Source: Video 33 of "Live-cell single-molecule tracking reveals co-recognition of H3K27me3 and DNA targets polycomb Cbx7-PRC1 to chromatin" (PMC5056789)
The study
The authors image single Cbx proteins, subunits of the Polycomb complex PRC1, in living mouse embryonic stem cells. They use knockout cells and mutant proteins to ask what governs Cbx binding to chromatin.

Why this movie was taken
It belongs to the residence-time series. The cells lack both Bmi1 and Mel18, two PRC1 subunits, and stably express Cbx7 fused to HaloTag at a basal level. HaloTag is labelled sparsely with the dye JF549, so individual molecules appear as spots, shown here in green; other structures are not labelled. Inclined (HILO) illumination, one panel, a two-dimensional view of three-dimensional motion. Each frame is a 30 ms exposure followed by 170 ms dark, so frames are 0.2 s apart; the printed clock runs from 0.0 to 49.8 s. The dark time and low laser power reduce bleaching, but a spot can still vanish by bleaching, unbinding or leaving focus. Scale bar 2 µm.

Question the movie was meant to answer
How long do individual Cbx7 molecules stay in place on chromatin in cells without Bmi1 and Mel18?

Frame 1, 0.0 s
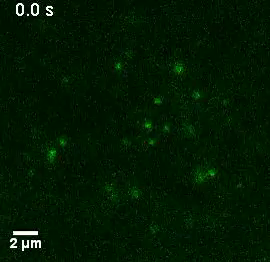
Cbx7 is the chromatin-reading subunit of canonical PRC1, a complex that helps keep developmental genes silent in embryonic stem cells. From other work, its chromodomain recognises H3K27me3, the mark laid down by PRC2, and a neighbouring basic region contacts DNA. Its C-terminal Cbox binds Ring1b, which pairs with Mel18 or Bmi1 to form the complex core. These cells lack both partners, so Cbx7 should be largely unable to work within a normal canonical PRC1. The experiment asks whether it can still hold chromatin, and for how long.

At this moment, about a dozen HaloTag-Cbx7 molecules stand out as separate spots, probably within the nucleus, although nothing marks its edge. Several are compact, including the small group near the centre, which means they moved little during the 30 ms exposure, as chromatin-bound molecules would. Others are broad and hazy, such as the one beside a compact spot at lower right; these are probably out of focus or moving during the exposure. Freely diffusing Cbx7 would mostly smear into background. Because labelling is sparse, the dark areas between spots do not mean Cbx7 is absent there. One frame cannot establish binding; that depends on which spots persist in place.

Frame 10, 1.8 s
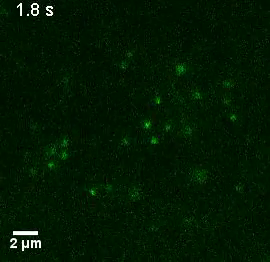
Several Cbx7 molecules have now held their places for 1.8 s, so chromatin can probably still retain Cbx7 without Bmi1 and Mel18. The central group persists in every frame, wandering no more than about 0.2 µm. A freely diffusing protein would leave such a spot within milliseconds, so these are probably bound molecules, jiggling with the chromatin fibre. The hazy molecules at upper and lower right also stayed put, so defocus explains their breadth better than free motion.

Other Cbx7 molecules turn over. The compact one at lower right is no longer distinct by 0.4 s, through unbinding, bleaching or leaving focus. Another appears near the right side by 0.8 s and stays, probably a new binding event or a molecule entering focus. On the left, the elongated spot resolves into two while a neighbour appears, so it probably held more than one molecule. Below them, a spot shifts over a micrometre between 0.8 and 1.8 s, which suggests a mobile molecule or successive brief visits.

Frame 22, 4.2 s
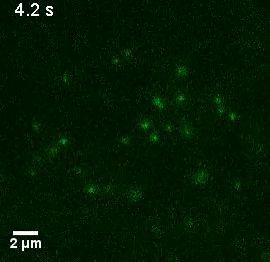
Cbx7 keeps a stable hold on part of the chromatin. The central molecules seen from the start now have dwell times of at least 4.2 s, a lower limit because they are still in place. Their neighbours wander much more, so stage drift cannot explain the difference. The spot below the left-hand cluster, displaced earlier, has now stayed put for 2.4 s, consistent with a mobile molecule that settled or a new one that bound.

Other Cbx7 molecules look loosely held. On the right, two spots roam about a micrometre around a steady one, and a third, stable until 3.4 s, then appears about a micrometre nearer the central group. These are probably weakly bound molecules hopping between nearby sites or riding on mobile chromatin, though one molecule replacing another cannot be excluded.

In the left-hand cluster, the top molecule and the outermost one persist, while one between them fades from its site by 3.4 s, by release, bleaching or defocus. A molecule visible nearby only at 3.0 s suggests a brief visit.

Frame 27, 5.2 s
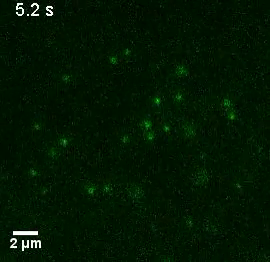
Most Cbx7 molecules keep hold of chromatin through this second, so the longest-lived central ones reach at least 5.2 s and still show no sign of release. The lower molecule of the central pair shifts about 0.3 µm toward its almost stationary partner, which fits local flexing of chromatin rather than diffusion through the nucleus.

Beside the steady upper-central molecule, a second, fainter one becomes distinct at 4.8 s, lies farther away at 5.0 s and is gone at 5.2 s. It probably made only a brief, weak contact before escaping or leaving focus; a new arrival each frame is also possible. On the right, the two roaming molecules give way to a single variable patch, compact again by 5.2 s, while their neighbour stays put. One may have left, or the two may now overlap.

Below the left-hand cluster, one faint molecule is lost after 4.6 s. Toward the bottom, a hazy molecule sharpens from 4.4 s and holds, having probably settled or entered focus.

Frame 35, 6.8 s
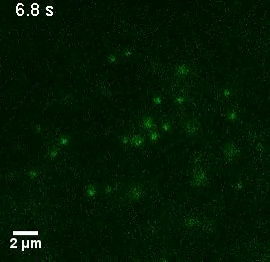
Without Bmi1 and Mel18, Cbx7 still divides between durable holding and brief contacts. The central molecules seen from the start remain, raising their minimum dwell to 6.8 s. Another joins them: after a faint haze beside the central pair at 6.2 s, a distinct spot appears between the pair and their left neighbour at 6.4 s and is still there at 6.8 s. It may have bound from the nucleoplasm or moved into focus; nearness alone does not show a shared chromatin domain.

On the right, the variable patch gives way by 6.2 s to a compact molecule under a micrometre away that then holds, as if a loosely held Cbx7 found a firmer site, though replacement is possible.

Other contacts are short. One molecule below the lower-left pair is seen only at 6.0 s; another, compact at lower right at 6.6 s, becomes a haze about a micrometre away by 6.8 s, probably having let go. The upper-left molecule dims but stays near its site until 6.6 s, then is lost, so a change of focus may have preceded release or bleaching.

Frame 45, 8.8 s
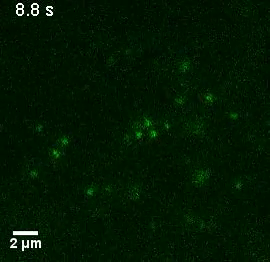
Without Bmi1 and Mel18, some Cbx7 stays on chromatin: the central pair is still in place, taking its minimum dwell to 8.8 s. The newcomer beside it holds only loosely. It blurs at 7.4-7.8 s, turns up compact about 0.7 µm away at 8.2 s, and then shifts again in each later view while the pair barely moves. It is probably making weak, repeated contacts within a small region, although successive molecules could look the same.

On the right, another Cbx7 seems to go from mobile to retained. It moves about 1.4 µm inward between 6.8 and 7.8 s, including nearly 1 µm within 0.2 s, then stays within about 0.3 µm through 8.8 s, as if it had found a firmer site.

A compact molecule above the central pair, in place since 0.0 s, is bright at 7.0 s and absent at 7.2 s while its neighbours stay sharp. So sudden a loss fits unbinding or bleaching after at least 7.0 s, not defocus. The two topmost molecules have nearly faded by 8.8 s, which defocus could produce as well.

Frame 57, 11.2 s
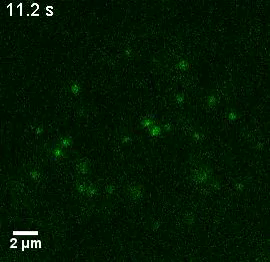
Without Bmi1 and Mel18, Cbx7 still holds chromatin at the central pair, whose minimum dwell is now 11.2 s, while other molecules keep making brief contacts around it. The restless newcomer beside the pair never settles: it shifts at 9.2 s, overlaps the pair at 9.4-9.6 s, and is no longer distinct there by 9.8 s, probably released, though bleaching or defocus would look the same.

Several Cbx7 molecules seem to be sampling chromatin. At upper left one is distinct at 9.8 s, and two are present together at 10.0 and 10.2 s; spots then change position by 1-2 µm between views until one is compact at 11.2 s. At lower right, compact spots at 9.6 s and at 10.8-11.0 s do not last, suggesting separate short visits. Farther up on the right, a broad haze gives way by 10.8 s to a compact molecule that holds to 11.2 s, perhaps newly bound.

The two topmost molecules brighten again in place from 9.0 s, so drifting focus probably dimmed them. Only the right-hand one remains distinct now.

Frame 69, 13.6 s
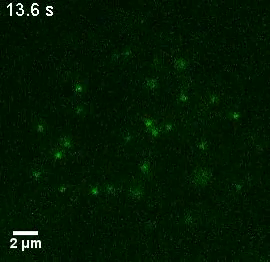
Without Bmi1 and Mel18, Cbx7 still shows both long holding and brief contact. The central pair stays in place, raising its minimum dwell to 13.6 s. A third molecule stands beside it at 13.2 s but not at 13.0 or 13.4 s, so this contact lasted under 0.4 s. At lower right, another is compact only at 12.0 s.

The upper-left molecule that turned compact at 11.2 s has not settled: it shifts about a micrometre by 11.8 s and is lost by 12.0 s. Cbx7 is close to the 11.2 s position again at 13.6 s, but a spot lay about 1 µm away one view earlier, so this looks like another passing molecule rather than rebinding.

Of two adjacent molecules at lower left, one is lost by 12.0 s while the other holds and sharpens. On the right, a molecule blurs at 12.4 s, then sits nearly 1 µm away by 13.6 s, probably loosely held.

Molecules are newly distinct above and below the pair at 13.6 s, but one view cannot show binding.

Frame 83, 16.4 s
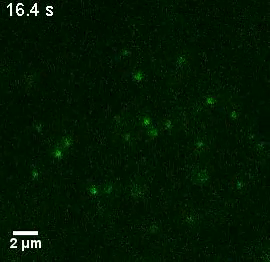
Without Bmi1 and Mel18, Cbx7 molecules now sort clearly into durable holders and brief visitors. The central pair's minimum dwell rises to 16.4 s, and the fainter molecules flanking it also keep their places throughout this interval.

The visitors are mobile. The molecule above the pair and both at upper left are lost by 14.0 s, and the one below the pair blurs and is lost by 14.6 s. Around the lower-left pair, a spot appears in most views from 14.4 to 16.0 s, first below the pair, then beside it at 15.2 s, between its members at 15.4 s and above it afterwards, as if one Cbx7 brushed past two occupied sites without being retained, though successive molecules are possible. Above the central pair, another contact lasts only from 15.4 to 15.6 s.

One newcomer does better. A molecule about 3.6 µm above the central pair appears at full brightness at 14.8 s and barely moves through 16.4 s. So abrupt an arrival fits new binding better than slow entry into focus. On the right, another holds position while dimming at 14.6 s and sharpening by 16.4 s, so changing focus explains it better than release and rebinding.

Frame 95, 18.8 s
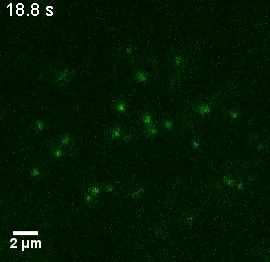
Without Bmi1 and Mel18, Cbx7 still holds durably at the central pair, whose minimum dwell rises to 18.8 s. The molecule flanking it on the right also stays put, and the one that arrived above at 14.8 s shifts only slightly, supporting stable binding there for at least 4.0 s.

One long hold ends. The broad molecule at lower right, steady since 0.0 s and probably just out of focus, is present at 16.4 s and lost over the next two views while its in-focus neighbours persist, so it unbound or bleached after at least 16.4 s.

A different behaviour appears beside the pair. A compact molecule, distinct at 16.8 s, moves away in steps of up to about 0.6 µm, pausing between them, and covers roughly 1.4 µm by 18.8 s. The pair barely moves, so whole-nucleus motion cannot explain this; the molecule is probably loosely held and hopping between nearby sites, or riding on unusually mobile chromatin. On the right, another moves nearly 1 µm inward by about 18.0 s, then stays close.

At lower left, a neighbour of the brightest molecule is distinct at 16.6 and 16.8 s, absent at 17.0 s, and back from 18.2 s at shifting positions, suggesting repeated brief contacts.

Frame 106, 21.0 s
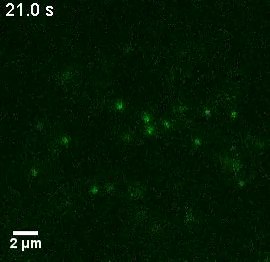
Without Bmi1 and Mel18, Cbx7 shows a long hold, an intermediate hold and roaming within this interval. The central pair stays bound, raising its minimum dwell to 21.0 s. The molecule that arrived above it at 14.8 s is bright at 19.2 s and gone by 19.6 s, so this stay, seen from start to finish, lasted about 4.5 s. Its abrupt loss fits unbinding or bleaching better than gradual defocus.

The molecule that had stepped away to the upper left of the pair has now settled, staying within about 0.2 µm from 19.0 to 21.0 s. A second Cbx7 roams around both. Seen below the settled molecule at 18.8 s, spots shift by up to about a micrometre per view, reach the pair by 19.2 s, lie above it at 19.6 s and beside the settled molecule at 20.0 s, then vanish. It is probably a single mobile molecule sampling occupied chromatin, or several in succession.

On the right, a Cbx7 blurs at 19.2 s, turns compact by 19.4 s about 0.5 µm away and then stays close. At lower left, a wandering neighbour is lost by 20.0 s; another, in place for over 12 s, is gone at 21.0 s beside a partner that persists.

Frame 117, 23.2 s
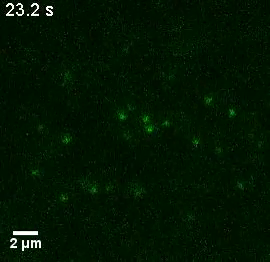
Without Bmi1 and Mel18, Cbx7 at the central pair remains on chromatin, raising its minimum dwell to 23.2 s. Its neighbour above and to the left also looks firmly held, staying within about 0.2 µm until 22.8 s, but by 23.2 s the spot lies about 0.8 µm away. The pair hardly moves, so this is probably release and rapid recapture nearby, or replacement by another molecule, rather than whole-nucleus motion.

Toward the upper right, Cbx7 moves about 1 µm over the interval, blurring at 21.8 s and then turning compact again, while two neighbours hold still. It is probably loosely held, or riding on mobile chromatin.

At lower left, a molecule absent at 21.2 s appears at full brightness at 21.4 s and keeps its place through 23.2 s, at least 1.8 s. Its sudden arrival fits new binding better than slow entry into focus, and the nearest molecule lost just before lay almost 2 µm away, so a return of that one is unlikely.

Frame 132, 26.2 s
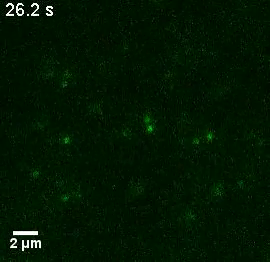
Without Bmi1 and Mel18, Cbx7 shows more losses than lasting arrivals over these 3 s, while the central pair holds on and raises its minimum dwell to 26.2 s. Several long holds end. The bright lower-left molecule, in place since 1.8 s, is present at 24.4 s and gone at 24.6 s, so a stay whose start and end are both visible lasted about 22.6 s. The molecule flanking the pair on the right, there from the start, is lost between 23.8 and 24.0 s, and a steady one toward the upper right goes by 25.8 s after about 25 s. These drops take one or two views beside neighbours that remain in focus, so they reflect release or bleaching rather than defocus. The upper-left neighbour and the upper-right roamer are lost by 23.6 and 24.0 s.

Near the steady molecule on the right, a faint Cbx7 present from the start of the interval moves about 1 µm inward and becomes compact by 25.6 s, then shifts only slightly. It was probably loosely held before reaching a firmer site or better focus. A spot below them at 24.2 and 24.4 s fits a brief contact. At lower left, three other molecules keep their places throughout, suggesting stable binding beyond the pair.

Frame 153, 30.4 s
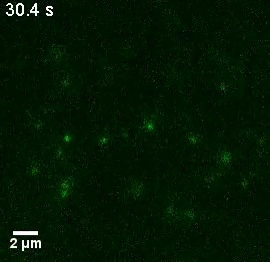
The upper Cbx7 of the central pair lets go of its site, or bleaches, after at least 28.4 s, showing that even very durable attachment to chromatin without Bmi1 and Mel18 has an observable end. It is in place at 28.4 s and gone at 28.6 s, while its partner stays sharp and reaches at least 30.4 s, so focal drift is unlikely. A second spot then shows around the partner at 28.8-29.4 s and 29.8-30.2 s, touching it and then lying up to about 1.2 µm away. It may be the released molecule being recaptured nearby, or another passing through.

Around them, sampling continues. One molecule below the pair shifts by up to about a micrometre in each view from 27.6 to 28.6 s, then is lost. At upper left, Cbx7 returns to one spot at 27.0, 27.4-27.8 and 28.4 s, while a contact at far left at 27.6 s is shorter. On the right, the outer molecule's site empties by 26.8 s and Cbx7 turns up about 1 µm away, stays close, dims around 28 s and is compact again from 29.0 s, while its inner neighbour holds. Two lower-left molecules also hold; the lowest blurs and roughly doubles in brightness, as if a newcomer overlapped it.

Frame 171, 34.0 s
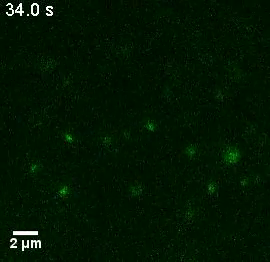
Without Bmi1 and Mel18, Cbx7 can still hold chromatin for over half a minute: the surviving member of the central pair keeps its place and reaches a minimum dwell of 34.0 s. A minimum is all this gives, because it has not yet let go. To its left, a molecule that appeared near 30 s also keeps its place throughout.

At lower left, the blurred lowest site is compact by 31.6 s but stays about twice as bright as it was before 28 s. The newcomer therefore probably remains beside the original, within the resolution limit, although better focus could add to the signal.

To the right of the central molecule, another Cbx7 moves about 1 µm by 32.2 s, then drifts more slowly and sharpens. Farther right, a broad molecule largely holds position; a companion about 1 µm below it is distinct only at 31.6 s, a brief contact. Its brightening at 34.0 s without sharpening suggests a second molecule overlapping it rather than refocusing.

At lower right, a hazy arrival at 33.4 s is compact by 34.0 s, but cannot yet be called bound.

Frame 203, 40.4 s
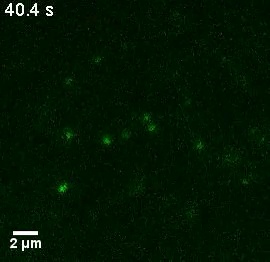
Without Bmi1 and Mel18, Cbx7 can hold chromatin still longer: the surviving central molecule raises its minimum dwell to 40.4 s. A second Cbx7 joins it, stretching the spot at 38.2 s and resolving 0.8-0.9 µm away from 38.4 s on. Relative to the survivor it lies within about 0.2 µm of where the lost partner sat ten seconds earlier. The same stretch of chromatin may have captured Cbx7 again, though a dye that recovered from a dark state would look the same.

The molecule to the right does not settle. It jumps about 1 µm outward between 34.8 and 35.0 s and drifts partly back by 37.2 s, then stays within about 0.4 µm, as if released and recaptured nearby.

The lower-right arrival is lost by 35.0 s. Molecules at upper left (37.4-38.8 s) and upper right (about 38.4-39.4 s) last little over a second and shift by half a micrometre or more. The broad molecule's brightening is already gone at 34.2 s, fitting a brief overlap.

At lower left, two molecules hold, but the outermost, present in every view since 0.0 s, fades at 39.6 s and is gone at 39.8 s, so it was retained for at least 39.6 s.

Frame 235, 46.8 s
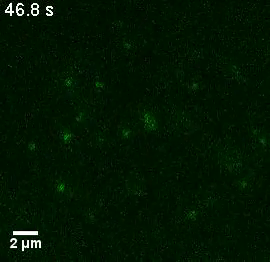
Without Bmi1 and Mel18, Cbx7 still occupies the central site. The survivor and its newer partner are cleanly separate to 41.8 s, then blur into an elongated patch. Two lobes can still be made out in nearly every view, 0.6-0.8 µm apart and in the same orientation, so the molecules are probably leaving focus rather than approaching each other or letting go. The broadening at 43.4-44.0 s has another cause: a mobile Cbx7 passes close beside them. The minimum dwell is 41.8 s without ambiguity, and probably 46.8 s.

The molecule to the right shifts about 0.6 µm by 41.4 s, dims and is lost by 43.6 s; Cbx7 is compact again less than 1 µm farther out from 44.2 to 45.2 s, consistent with loose holding. The molecule left of the pair, in place since about 30 s, is gone after 41.2 s, a stay of some 11 s.

At lower left, the lowest site splits into two spots at 45.4-45.8 s, then drops by about 40% in brightness at 46.0 s to one spot. The site had therefore held more than one molecule, and one left or bleached. Its upper neighbour persists while Cbx7 samples around it, both above and below, between 43.4 and 46.2 s.

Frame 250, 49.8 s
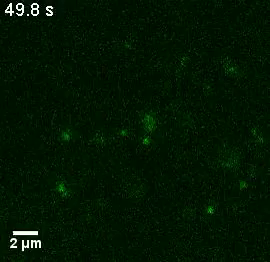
Without Bmi1 and Mel18, Cbx7 is still divided between lasting holds and brief contacts as the recording ends. The central patch keeps its place, its brightness and, in most views, its two lobes, so the surviving molecule probably held for all 49.8 s. At lower left, Cbx7 occupies the upper site for the whole recording too. A mobile molecule comes up from below the central patch, shifting 0.5-0.7 µm in each of the last three views and ending about 1.5 µm from it, so it is not yet bound.

A molecule seen above the upper lower-left site moves about 1.3 µm between 46.8 and 47.2 s, stays close until 48.0 s, and merges with a faint, steadier spot by 48.4 s, which dims again soon after. At lower right, a mobile Cbx7 joins a faint, steady one from 47.4 s, brightens the site at 48.4 s, separates at 49.2 s and is compact over a micrometre away at 49.8 s, fitting a passing visit. Both upper-left molecules are lost by 47.8 s.

Cbx7 can evidently be retained without these partners; whether retention is altered requires bleach-corrected comparison with other cells.

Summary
Cbx7 reads H3K27me3 through its chromodomain and contacts DNA. From other work, it joins canonical PRC1 through Ring1b, which pairs with Mel18 or Bmi1. Without both partners, Cbx7 here still shows behaviour ranging from brief contacts to long holds, probably through its own chromatin contacts. Of the two central molecules present at 0.0 s, one lasts until 28.4 s and is gone at 28.6 s; the other is distinct to 41.8 s and probably stays to 49.8 s, blurred beside a newcomer. The upper lower-left site and one at far right are occupied in every view. A few stays are seen from start to finish: about 22.6 s (1.8-24.4 s), about 11 s (30-41 s) and about 4.5 s (14.8-19.2 s). Others are seen only once, as at 13.2 s, or roam about a micrometre per view, as at 18.8-20.0 s. Several long holds end within one or two views beside sharp neighbours, which fits release or bleaching. About a third fewer spots remain at the end, through bleaching, release or defocus.

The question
The movie answers partly. Individual Cbx7 molecules can probably stay on chromatin for tens of seconds without Bmi1 and Mel18: at least 41.8 s for the surviving central molecule, 39.6 s for the outermost left one, 28.4 s for the lost central one. These are minima, because the molecules were bound at the start, and they are selected cases. Intermediate stays last 4-23 s and some contacts under 0.4 s. Exchange could pass unnoticed. The study's matching wild-type movie also contains holds of over 20 s, so long holds alone do not show that retention has changed; spot density differs too much for a direct comparison. In wild-type cells, one study puts long-lived Cbx7 binding near 10 s after bleach correction (PMC5970213), while another found it outlasting the dye (PMC7873255). Whether holding changes here needs many tracks and bleach correction.

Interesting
1. Some sites seem to take up Cbx7 repeatedly. A new molecule appears at 38.4 s within about 0.2 µm of where the lost central partner sat, and the lowest lower-left site brightens about twofold near 28 s, then splits in two at 45.4 s before one leaves. They may be H3K27me3-rich chromatin holding several molecules. Confidence is moderate for shared occupancy, low for cause, because a dye can also recover from a dark state. Co-imaging the mark, Eed loss and two-dye labelling would test this.

2. Long-lived molecules share a slow shift, mostly 0.3-0.6 µm in one direction by 40 s, as nuclear or stage drift would give. The surviving central molecule goes further, about 1.3 µm by 30 s, with 0.7 µm in the first 10 s while most others moved under 0.35 µm. The central pair also closes from about 1.4 to 1.0 µm by 5.2 s and 0.7 µm by 26.2 s. Local chromatin flexing probably adds to the shared drift. Confidence is moderate. H2B or locus labels with fiducials would separate them.

3. Roaming Cbx7 often reappears within about a micrometre, including around the surviving central molecule just after its partner's loss, suggesting local recapture. Confidence is low, because different molecules could arrive in turn. Faster, sparser imaging and chromodomain or DNA-binding mutants would test it.

